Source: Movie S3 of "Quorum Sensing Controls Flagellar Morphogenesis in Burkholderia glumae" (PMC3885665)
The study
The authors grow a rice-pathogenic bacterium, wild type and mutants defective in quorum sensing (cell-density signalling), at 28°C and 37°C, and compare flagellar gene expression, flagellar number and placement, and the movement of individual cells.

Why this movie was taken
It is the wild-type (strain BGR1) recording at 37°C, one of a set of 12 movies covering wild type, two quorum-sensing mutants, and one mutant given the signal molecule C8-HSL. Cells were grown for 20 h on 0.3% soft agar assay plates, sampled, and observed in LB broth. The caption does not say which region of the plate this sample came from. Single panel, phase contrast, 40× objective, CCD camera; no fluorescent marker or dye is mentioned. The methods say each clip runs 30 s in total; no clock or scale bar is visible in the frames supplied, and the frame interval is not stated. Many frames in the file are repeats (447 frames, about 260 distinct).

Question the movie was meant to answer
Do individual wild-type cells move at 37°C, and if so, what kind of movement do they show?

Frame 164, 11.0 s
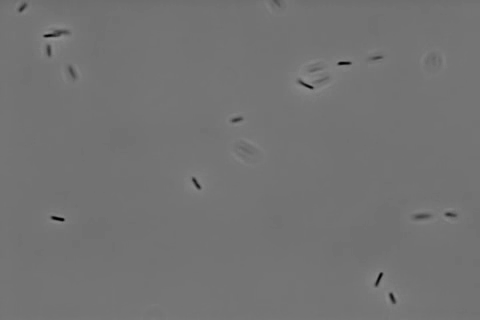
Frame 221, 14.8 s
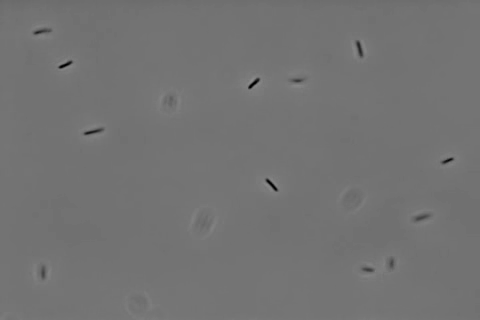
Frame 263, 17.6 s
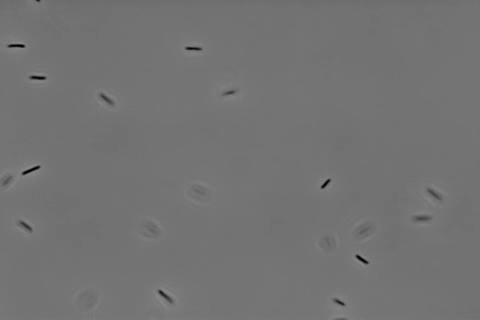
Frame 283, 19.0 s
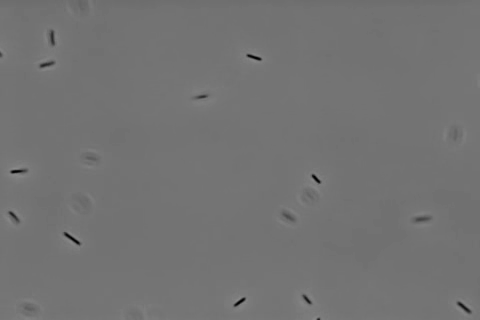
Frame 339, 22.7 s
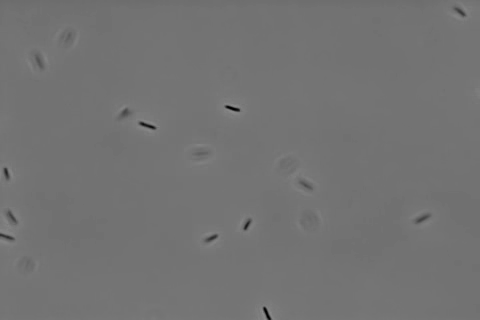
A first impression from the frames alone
Cells that 'stop' are swept less than the drift, so they are held or push back rather than simply losing thrust. Seen: both rods run left and then almost halt while swinging through large angles. The trio cell shifts under half a body length in about 1.5 s, and the right-of-centre rod about one length in about 2 s. Over the same seconds an asymmetric, apparently unpropelled body crossing the upper field keeps sliding left at about 1.2 lengths per second. Established: a free cell that loses thrust should be carried with the surrounding fluid. Inference: the stops may be brief tethering by a flagellum, weak thrust against the flow, or entry into slower fluid near a wall. My notes read these stops as lost flagellar coordination, which does not by itself explain the resistance to drift. The attached rod is blurred while these cells are sharp, so they are probably not lying flat on the same surface.

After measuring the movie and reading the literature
Pausing cells lag one drifter; holding not shown
Two bacteria that pause really do move less than a nearby drifting body, but that body was blurred and the current at the cells' own depth cannot be measured well enough to say that they were held or pushing back.

The test that would decide this cannot be run: the movie has no beads or depth scale, so the current at the paused cells is not measured. What follows separates what is seen from that gap.

Seen: cell A runs left, moves (-2,+6) px from 15.0 to 16.1 s, creeps nearly one length over the pause, runs again and pauses again. Cell B moves (-24,-7) px in 2.4 s and turns end-on. One blurred body slides at about -21 px/s. In 17 of 17 sharp pauses (13 tracks) the leftward speed is below the body's; with selection centred on the body's own velocity, 15 of 19. So the observation holds, though part of the first count comes from selection.

Does that mean the cells are held? One body in another focal layer is a weak reference. Sharp slow cells cluster near (-12,+2) px/s, and running velocities over the whole movie form a ring centred on (-12.7,+2.8). Around three selection centres, 12 of 17, 13 of 18 and 13 of 19 pauses lie within 10 px/s of that ring centre, more than lie near zero or near the body. That favours ordinary pauses carried in a slower layer.

Against me: the ring centre shifts with my speed cut, from -9.6 to -18.0 at 13-20.5 s, with an interval of -21.0 to +8.5, and to about -26 later. The slow cluster is made of the cells in question. A lags even the slower drift by about 11 px in its first second, near three passive standard deviations, and B turns more than passive rods. A shared weak thrust therefore remains possible.

Tight tethering looks unlikely. The attached rod's best point is steady to 0.24 px and a cell that attaches and pivots in S1 to 0.53 px (medians), against 2.4-2.5 px for A and B, which also stay sharp. But the S1 cell's worst windows reach 2.9 px, so a slack tether is not excluded. A's swing lies in the range of flagella-less mutants and needs no anchor.

The paper describes directional swimming; Fig 5C shows seven smooth or curved paths, one doubling back, without pauses or drift. Pauses between runs are known in P. putida with a polar tuft. What is left is a sighting of such pauses in B. glumae in this movie; cause, depth and flagellar state are untested.

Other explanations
1. Weak or wrapped-bundle thrust early in the pause (about 25%). For: the residual lags; B's extra turning. If local drift is -21.8, A's first 0.5 s has 22 px/s of axial relative motion. Against: while A turns, relative motion becomes sideways (along 6, perpendicular 19 px/s). Flagella cannot be seen.
2. Brief tethering by a flagellum (about 10%). Against: A and B keep drifting overall, stay sharp while the attached rod is blurred, and B goes end-on. Best fixed point on A or B wanders 2.5 and 2.4 px in about 1.3 s, against 0.24 (95th percentile 0.67) for the attached rod and median 0.53 for a cell that attaches and pivots in S1. Weakening this: the S1 cell's own tail reaches 2.17-2.89 px in 10 windows, and 257 of 308 free passive windows are below 2.4 px in movies with almost no flow, so the measure rejects a tight pivot, not a slack tether. A free cell carried at -12.7 px/s for 1.3 s would by arithmetic wander more than 2.5 px, but these windows were picked as the stillest.
3. Entry into near-wall slow fluid as a separate event (about 5%): no focus step at pause onset; depth not measured.
4. Repeated frames or tracking jumps: excluded by using distinct frames and viewing both cells.

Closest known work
Nearest: PMC5711944 (opened, passages), Pseudomonas putida with a polar tuft: stops in motor rotation interrupt swimming; long ones halt the body and loosen the bundle. Same: pauses between runs in a polar multi-flagellated swimmer. Different: species, labelled flagella, no current. PMC9198570 (opened, passages): R. sphaeroides stops with reorientation beyond Brownian. PMC9021275 (opened, passages): model of push, pull, wrap and pauses; lists Burkholderia sp. among wrappers. PMC13507449 (abstract opening only): P. putida modes in shear flow. Left as new: only the sighting of such pauses in wild-type B. glumae at 37 C (no report found); the claimed resistance to drift is unproven.

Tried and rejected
My earlier conclusion that the mismatch is a plain reference artefact: withdrawn, because the ring-centre drift moves with the speed cut and is too loose at the time of the pauses. First circle fit, cut on lab-frame speed, gave -7.8 px/s. Mean velocity by sharpness is not a usable depth profile. Pause velocities selected by a lab-frame cut are biased; redone around three centres. Fixed-pivot search: no tight pivot, but weak against a slack tether. Pause fraction at 28 against 37 C left unclaimed: adhered cells and linking errors.

